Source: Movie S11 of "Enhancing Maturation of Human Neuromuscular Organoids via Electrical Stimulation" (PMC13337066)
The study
The authors grow organoids from human iPSC-derived neuromesodermal progenitors. These self-organise into a spinal cord neural part and a skeletal muscle part that form neuromuscular junctions. The authors apply electrical pulses and study the effects on the organoids.

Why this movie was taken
To examine the response to pulses when neuromuscular junctions are pharmacologically blocked. It shows day 60 control organoids, with no earlier stimulation training. Pulses are 1 Hz, 10 V, 10 ms. Curare is a blocker of neuromuscular transmission; its dose is 10 µM in the text but 10 nM in the supplement. The line is probably WTC-11 with GFP-tagged titin, but this is not stated for this movie. It is a single-panel transmitted-light view with no fluorescent marker; parts of several organoids are visible, and their neural and muscle regions are not labelled. Printed text marks conditions: the first frame has none, the last reads "Electrical stimulation" and "Curare". No clock or scale bar is seen in these frames; the frame interval is not given.

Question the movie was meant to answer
Do the organoids move under the different printed conditions, and if so, how?

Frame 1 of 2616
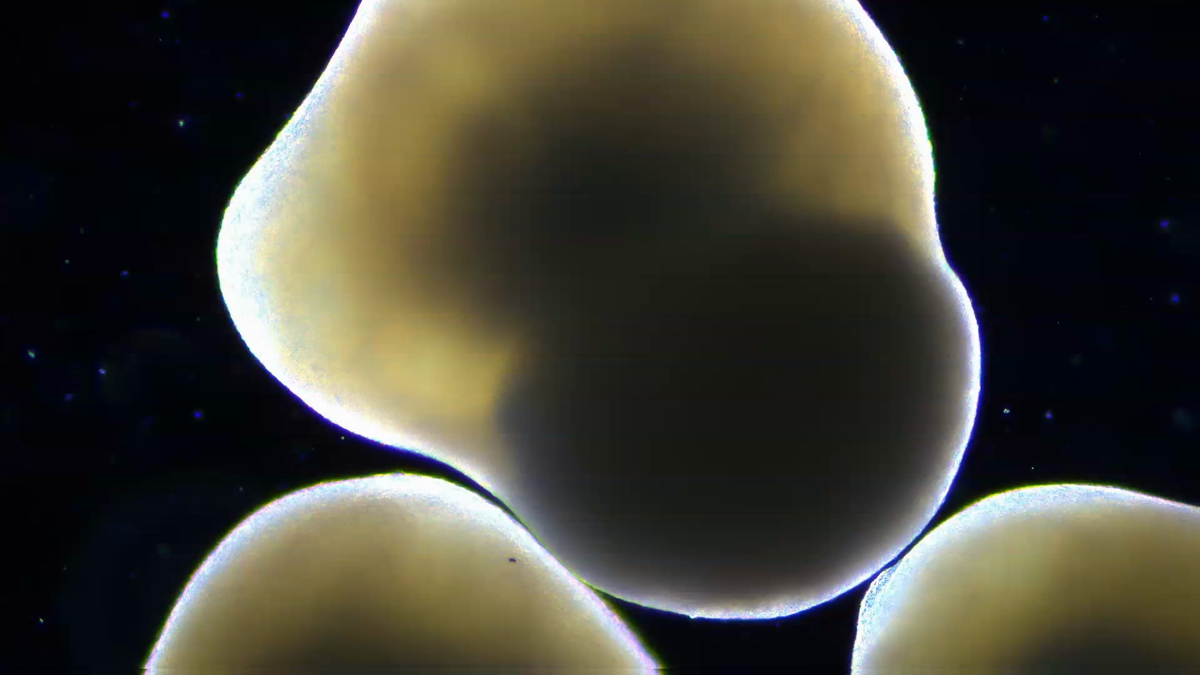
These neuromuscular organoids pair a spinal cord-like neural part with skeletal muscle, both derived from neuromesodermal progenitors. At their junctions, a motor neuron action potential releases acetylcholine, which opens nicotinic receptors on the muscle fibre. The fibre depolarises, releases calcium from the sarcoplasmic reticulum and shortens, and if enough fibres shorten together, the tissue around them is pulled along. Curare competes with acetylcholine at those receptors, leaving the fibre's own sodium channels and contractile machinery largely intact. The experiment therefore asks which movements need the synapse: spontaneous neural drive should fail under curare, whereas field pulses may still excite muscle directly, and 10 ms is probably long enough to do so.

At this point no condition is printed, so this is presumably the untreated, unstimulated baseline. The largest organoid has a light-transmitting region joined to a dense, rounded lobe that blocks most light, which shows regional differences in thickness or cell packing but does not tell us which part is muscle. Its smooth, continuous margin suggests an intact surface. Two neighbours lie against or very close to it, so a contraction in one could push another passively. A single frame cannot tell whether any fibres are contracting; this posture is the reference for later movement.

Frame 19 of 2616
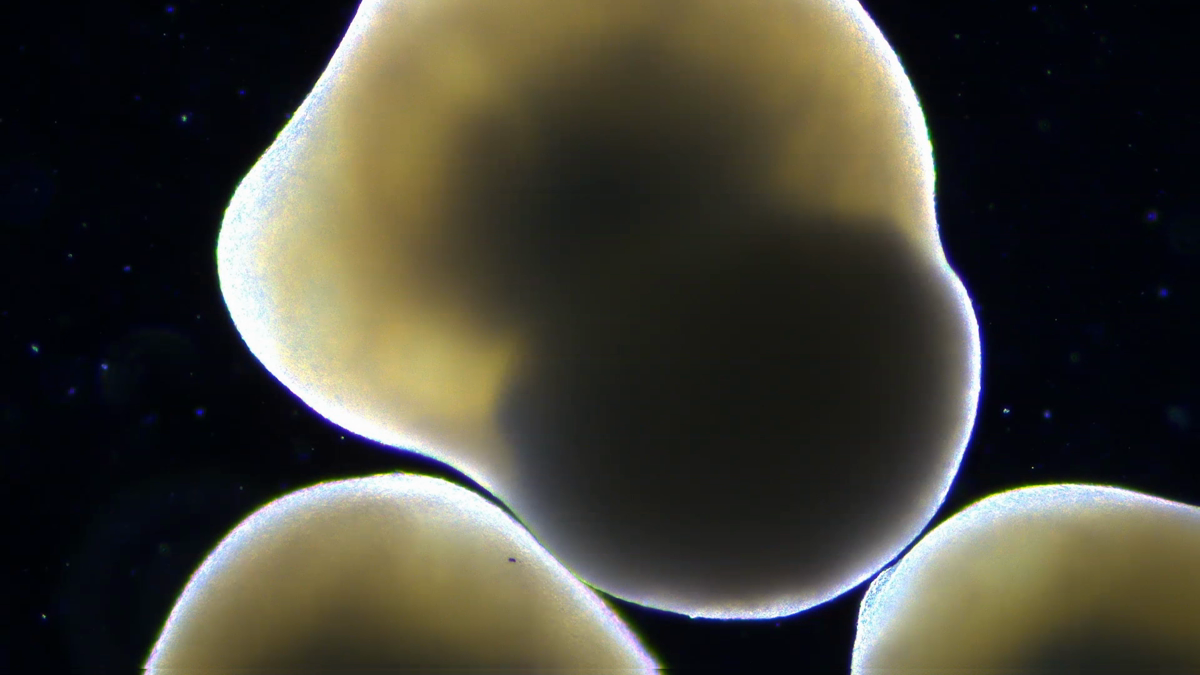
The organoids stay mechanically quiet over this short stretch, still with no condition printed. The large organoid keeps the same outline, including the notch where its dense lobe meets the lighter region, and neither neighbour shifts at the places where they lie close together. A few particles suspended in the medium drift slightly while the tissue holds its position, so gentle fluid movement is not carrying the organoids along.

Any spontaneous motor neuron firing in this interval therefore failed to recruit enough fibres, in enough synchrony, to pull the surface visibly. That does not show that the neurons are silent or the junctions immature: subthreshold activity, scattered single-fibre twitches or contraction deep in the opaque tissue could all go unseen here, and the interval may simply fall between bursts. It is too brief to define the baseline, but it gives a still reference against which even a small twitch should stand out.

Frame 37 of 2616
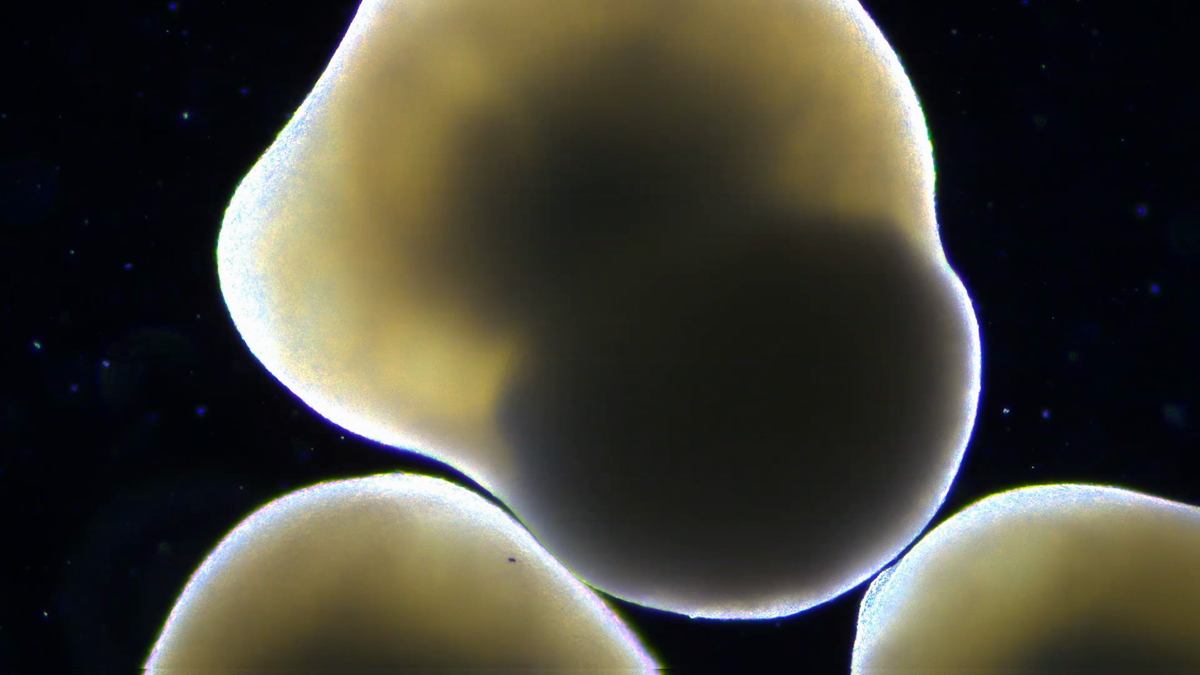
The organoids remain mechanically quiet, still with no condition printed: the large organoid's margin, its notch and the narrow gaps to both neighbours hold their positions throughout, while only particles in the medium keep drifting. The stillness now covers both kinds of movement that muscle could produce here. No brief twitch appears in the frames sampled, and no slow shortening builds up, so the tissue is not creeping into a sustained contracture.

Without visible pulling, the muscle is probably at rest or active in too few fibres to deform the mass around it. Because the frame interval is unknown, this quiet spell may still be shorter than the gap between spontaneous bursts, and it says nothing yet about whether the junctions work.

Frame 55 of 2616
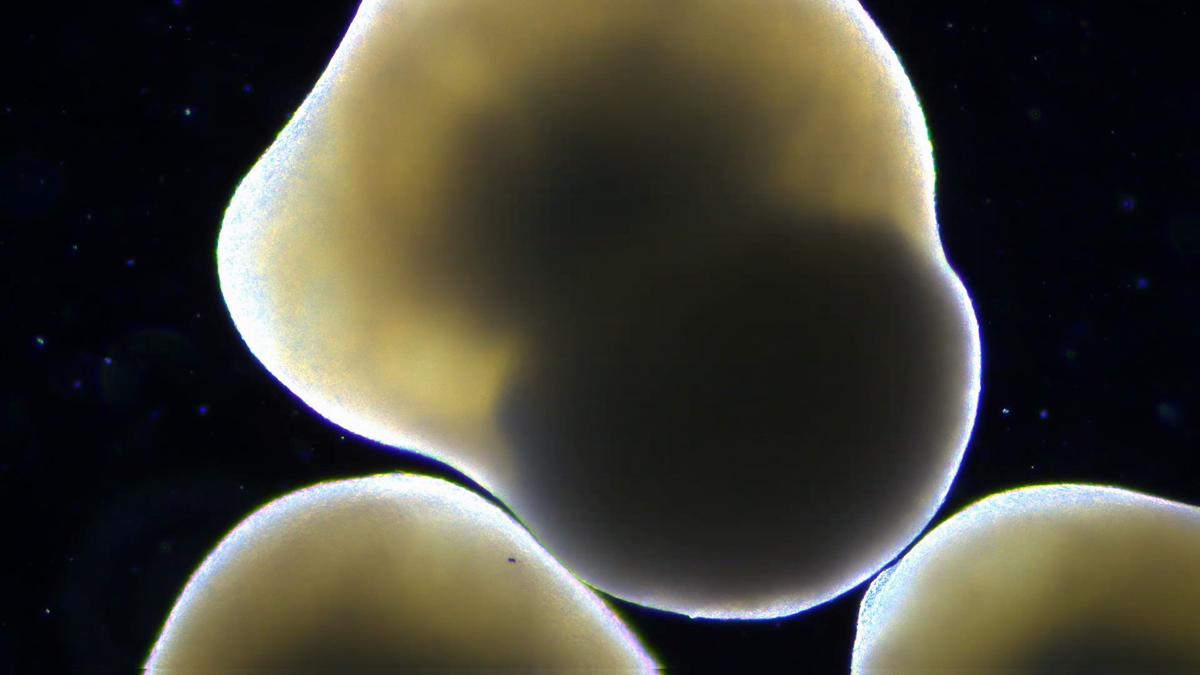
The organoids show no visible contraction over this interval either, and no condition is printed yet. The large organoid's surface stays in place even along the flank where the dense lobe joins the lighter tissue, and both neighbours keep their positions, while the particles in the medium continue their slow drift.

The quiet baseline is therefore longer but not different in kind: whatever the motor neurons are doing, they are not driving enough synchronous fibre shortening to move the surface in the frames sampled. If this lasts until the first condition is printed, stillness under curare alone would say little about whether the block works, because there would be no spontaneous movement to abolish. The more informative comparison would then be between pulses given with and without curare, if the movie includes both.

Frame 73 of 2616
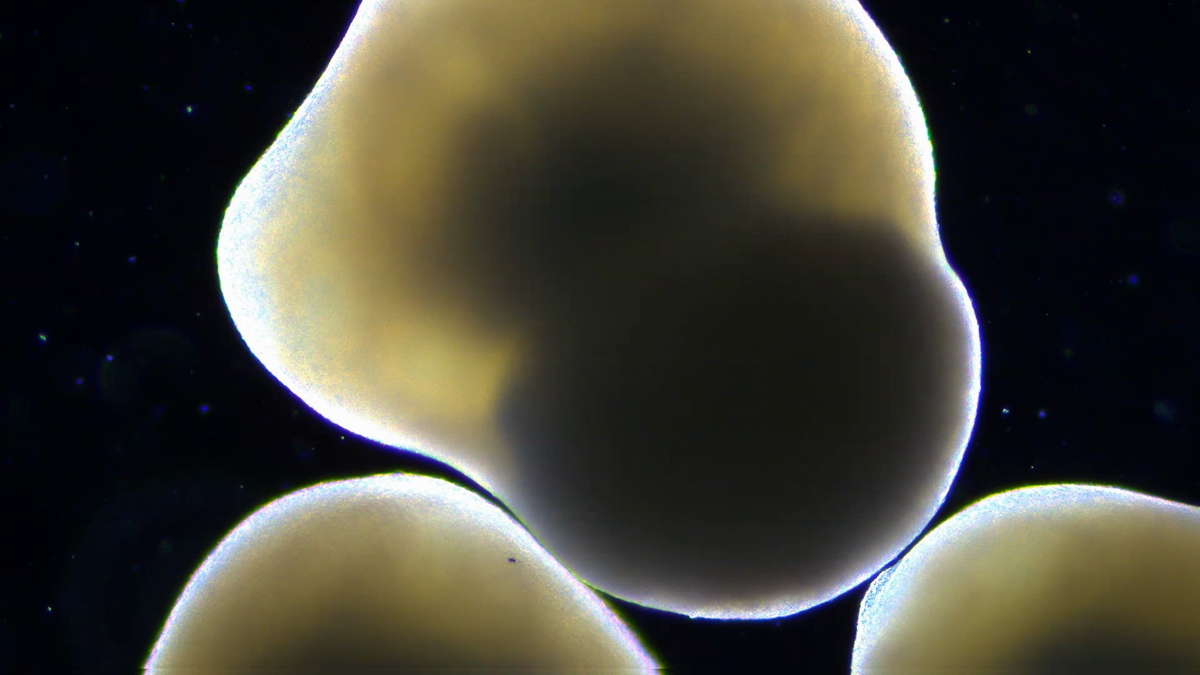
The organoids remain mechanically at rest, with no condition printed: the large organoid's margin and notch hold their positions, and neither neighbour shifts where they lie close together. The medium offers a second, independent check. Particles beside the dense lobe barely move and those farther out drift slowly and steadily, without the back-and-forth jerk that a twitching organoid would probably impart to the fluid around it.

This makes a coordinated contraction of the visible tissue unlikely in the sampled frames, although a very brief twitch between them, or weak shortening of a few deep fibres, could still be missed. The biological reading is unchanged: any spontaneous motor neuron activity is not being converted into enough synchronous muscle force to move the organoid.

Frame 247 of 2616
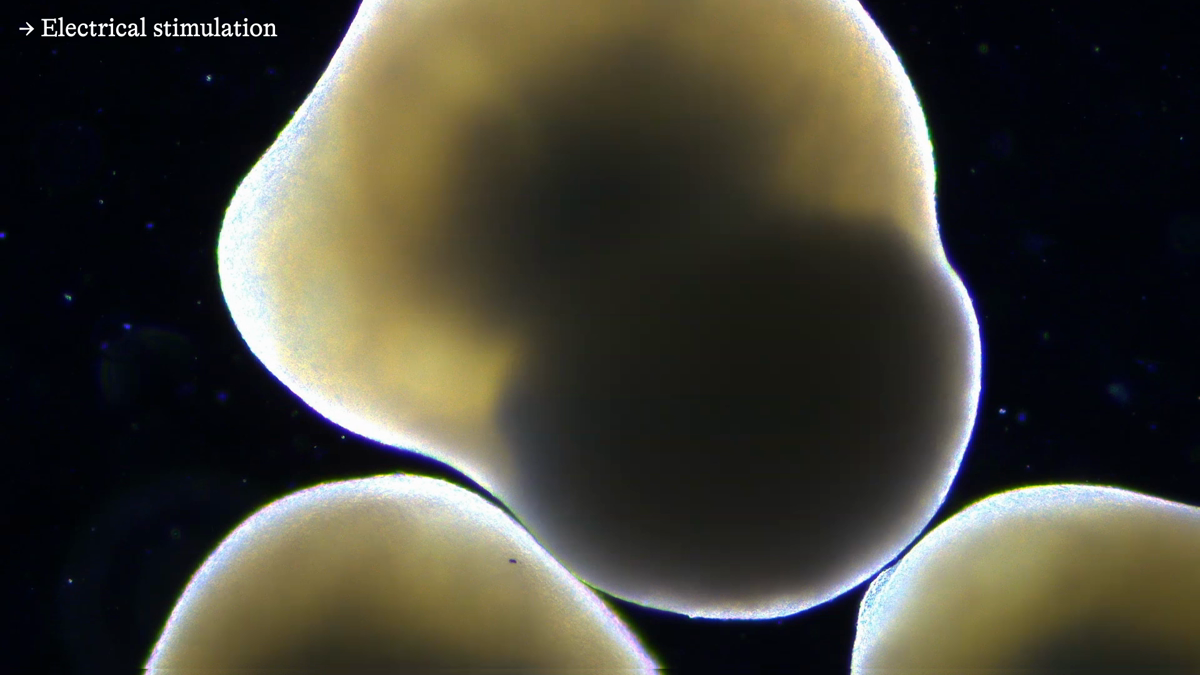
The organoids now enter the stimulation period, but no contraction is visible yet. The margin, the notch and the close approaches to both neighbours hold their places up to the first frame printed "Electrical stimulation", and the particles beside the lighter flank drift steadily without a jerk. The muscle therefore stayed mechanically quiet through the later part of the baseline, though a twitch between sampled frames could still be missed.

Curare is not printed, so the junctions are presumably unblocked. A pulse could shorten fibres by two routes: exciting motor axons that release acetylcholine, or depolarising the muscle membrane directly. Movement here could not separate them, but it would provide the comparison for pulses under curare.

One labelled frame cannot show that the muscle failed to respond. At 1 Hz, with twitches typically lasting a fraction of a second, it may fall before the first pulse or while the fibres are relaxed.

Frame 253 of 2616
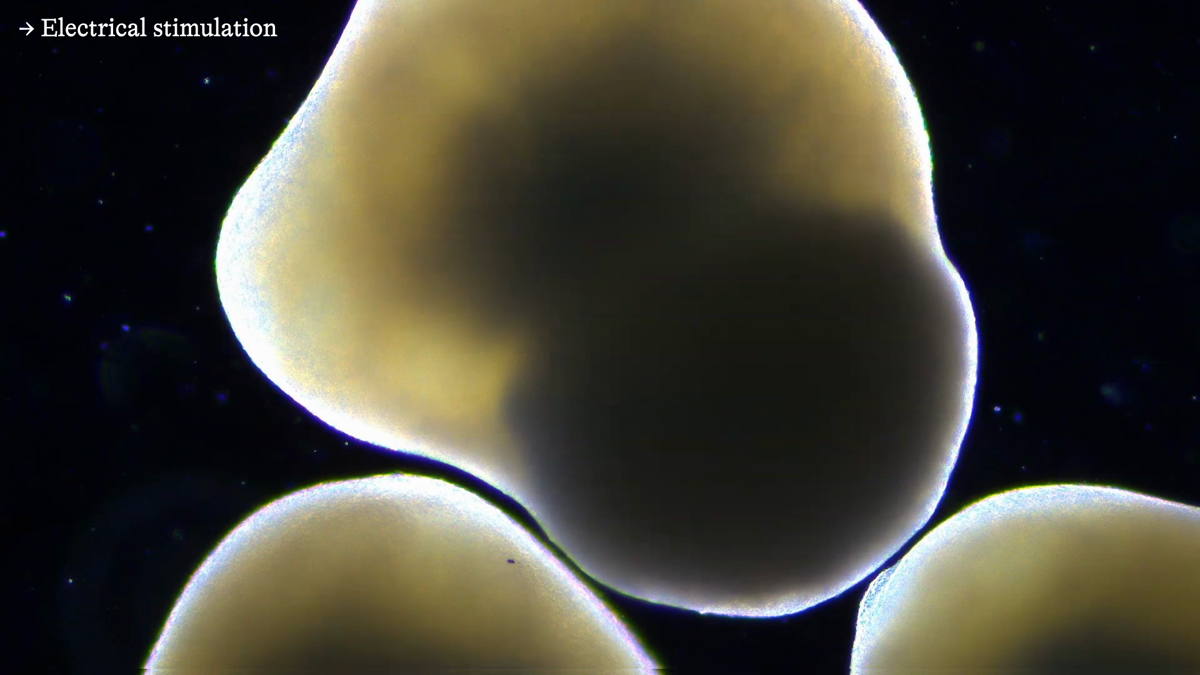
The large organoid makes its first visible contraction, almost certainly muscle fibres shortening together in response to a pulse. Its dense lobe draws inward by about 1.2% of its width within a few frames: the border with the lighter tissue shifts toward the lobe's centre, the outer margin pulls in, the base lifts, and the gap to the neighbour beside the flank opens. The lobe is still displaced now, so relaxation has not been seen. Nearby particles shift inward with the outer margin, probably carried by displaced fluid.

The far tip of the lighter region moves outward almost as far as the lobe moves in, so part of the motion carries the whole organoid toward that tip. The rest is a change of shape, because the lower flank bulges while the upper flank dents in. That unequal deformation points to force generated inside this organoid rather than a shift of the dish. The neighbour beneath the flank is nudged slightly the same way near its contact with the lobe, probably passively. None of this shows that the dense lobe is the muscle, since fibres beside or beneath it could pull it.

After a quiet baseline, onset under the stimulation label points to pulse-evoked excitation, although one movement cannot establish the 1 Hz rhythm. Motor axon release of acetylcholine and direct membrane depolarisation both remain possible.

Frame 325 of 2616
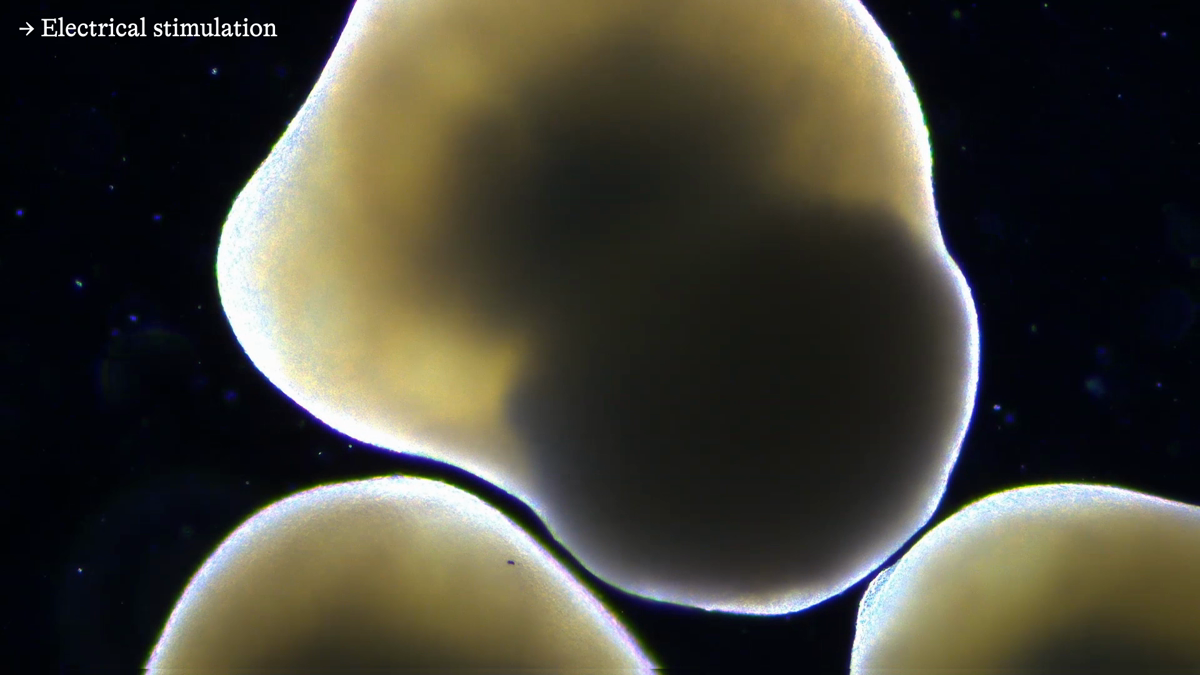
The large organoid now twitches repeatedly and relaxes between twitches, which supplies the relaxation missing from the last note. The dense lobe's outer margin eases outward and draws in again three more times, about 24 frames apart, and the far tip of the lighter region bulges outward each time the lobe draws in. The organoid is thus both deformed and carried a little toward that tip. This fits fibres shortening and passing strain through a cohesive, deformable tissue. The neighbour beneath the flank rocks very slightly in time with it, most near their contact, as expected of a passive push.

Repeated release suggests that calcium is being pumped back into the sarcoplasmic reticulum between excitations and that elastic tissue restores much of the shape, rather than the muscle fusing into tetanus or contracture. Recovery is not complete, however. After the first twitch the lobe's outer margin returns to its resting position, but each later relaxation stops slightly shorter while the contracted position hardly changes, and the flank stays bulged even in the relaxed phase. Residual shortening between pulses or slow resettling could do this, and it explains the smaller excursions without any loss of contraction. The regular repeat makes pulse-driven contraction likely; it would be 1 Hz if the movie runs near 24 frames per second. Whether the pulses act through motor axons or directly on muscle is still unresolved.

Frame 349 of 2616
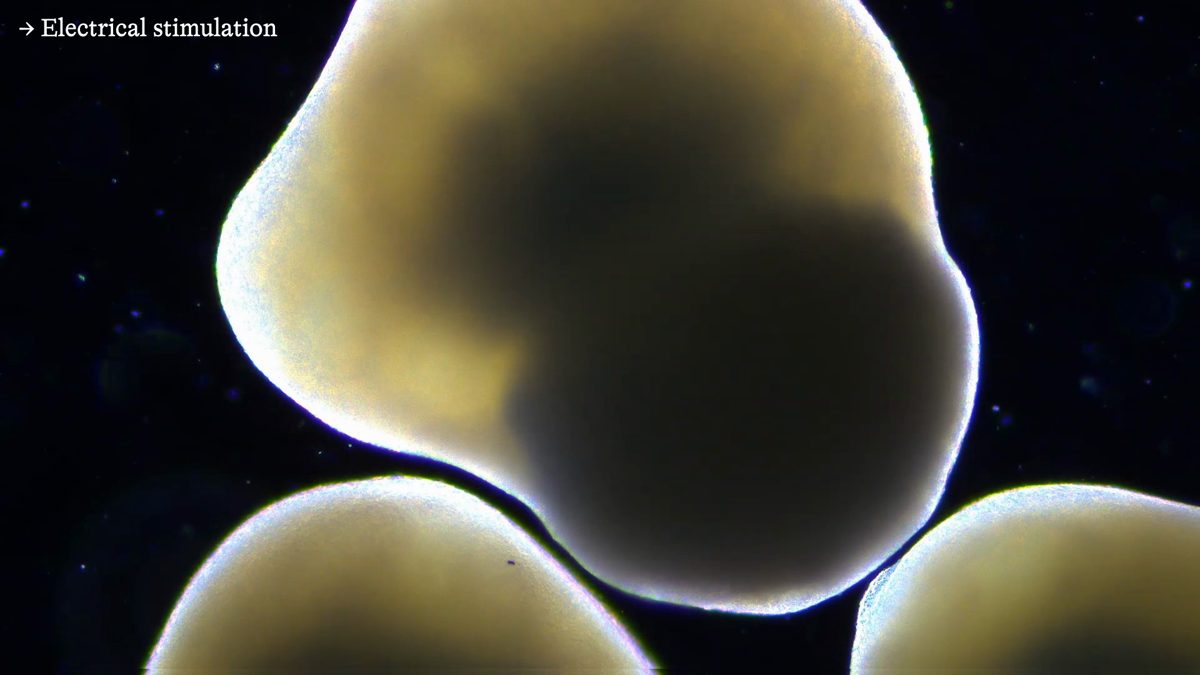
The large organoid completes another full twitch cycle. Its dense lobe starts drawn in, eases outward over roughly ten frames, then draws in again near the end by about 0.9% of its width, some two-thirds of the first contraction. Because the interval is almost exactly one cycle long, it begins and ends in nearly the same contracted posture, and only the outward phase between them shows the movement. The lighter region's tip bulges outward with the lobe's inward phase, as before.

The fibres are therefore still being excited together with each presumed pulse. The excursion is smaller than the first mainly because relaxation now stops further in; the contracted position has moved slightly inward too. Fibres may be carrying some residual tension from one pulse to the next, or the organoid may be settling into a new position, and tracking its outline cannot separate these. The stimulation label is still present without curare, so this remains the presumably unblocked response. Any change under curare would need comparison with a twitch of this size.

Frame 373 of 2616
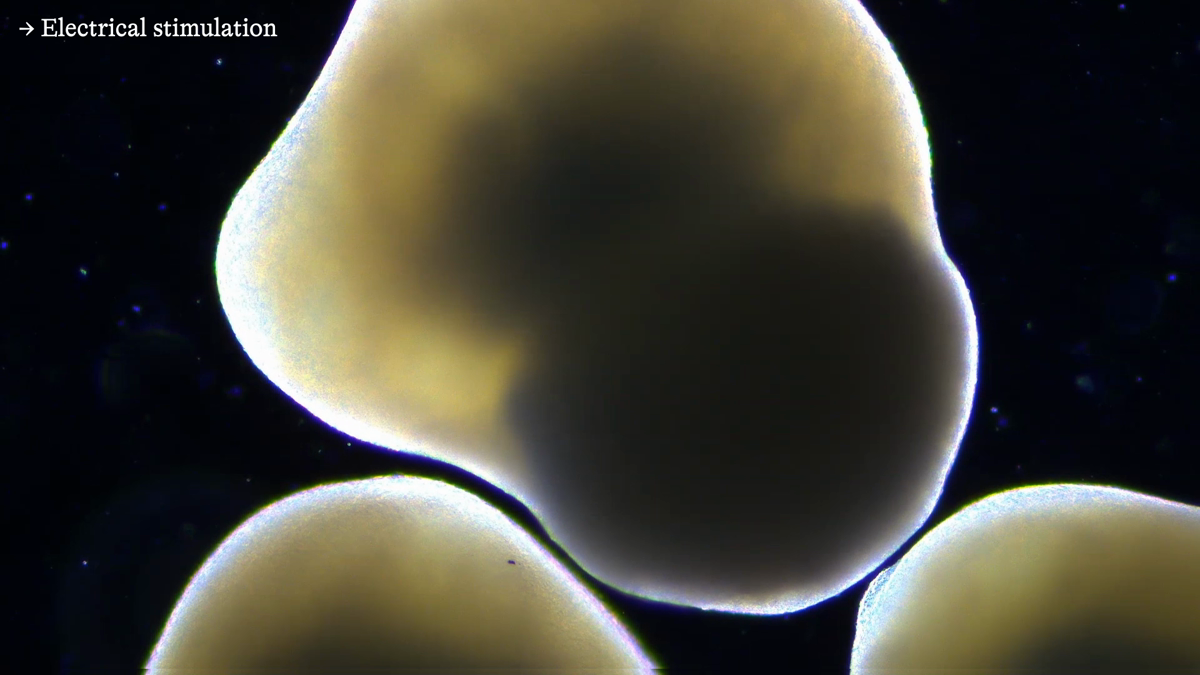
The large organoid makes one more complete twitch of much the same size. Its dense lobe relaxes outward through the middle of the interval, then draws in quickly near the end by nearly 1% of its width, while the far tip of the lighter region bulges outward. The interval again spans one cycle, so the posture at its start and end is nearly identical although a full relaxation and contraction lie between.

The size and direction match the previous twitch, so the fibres are responding to successive pulses about as strongly as before, with no sign of lost recruitment or fatigue. The inward phase is quicker than the return, as expected when calcium release and shortening are followed by slower calcium re-uptake and elastic recoil. The relaxed lobe still rests further in than it did before stimulation, so some displacement persists between twitches. Curare is still not printed, so this is the presumably unblocked condition.

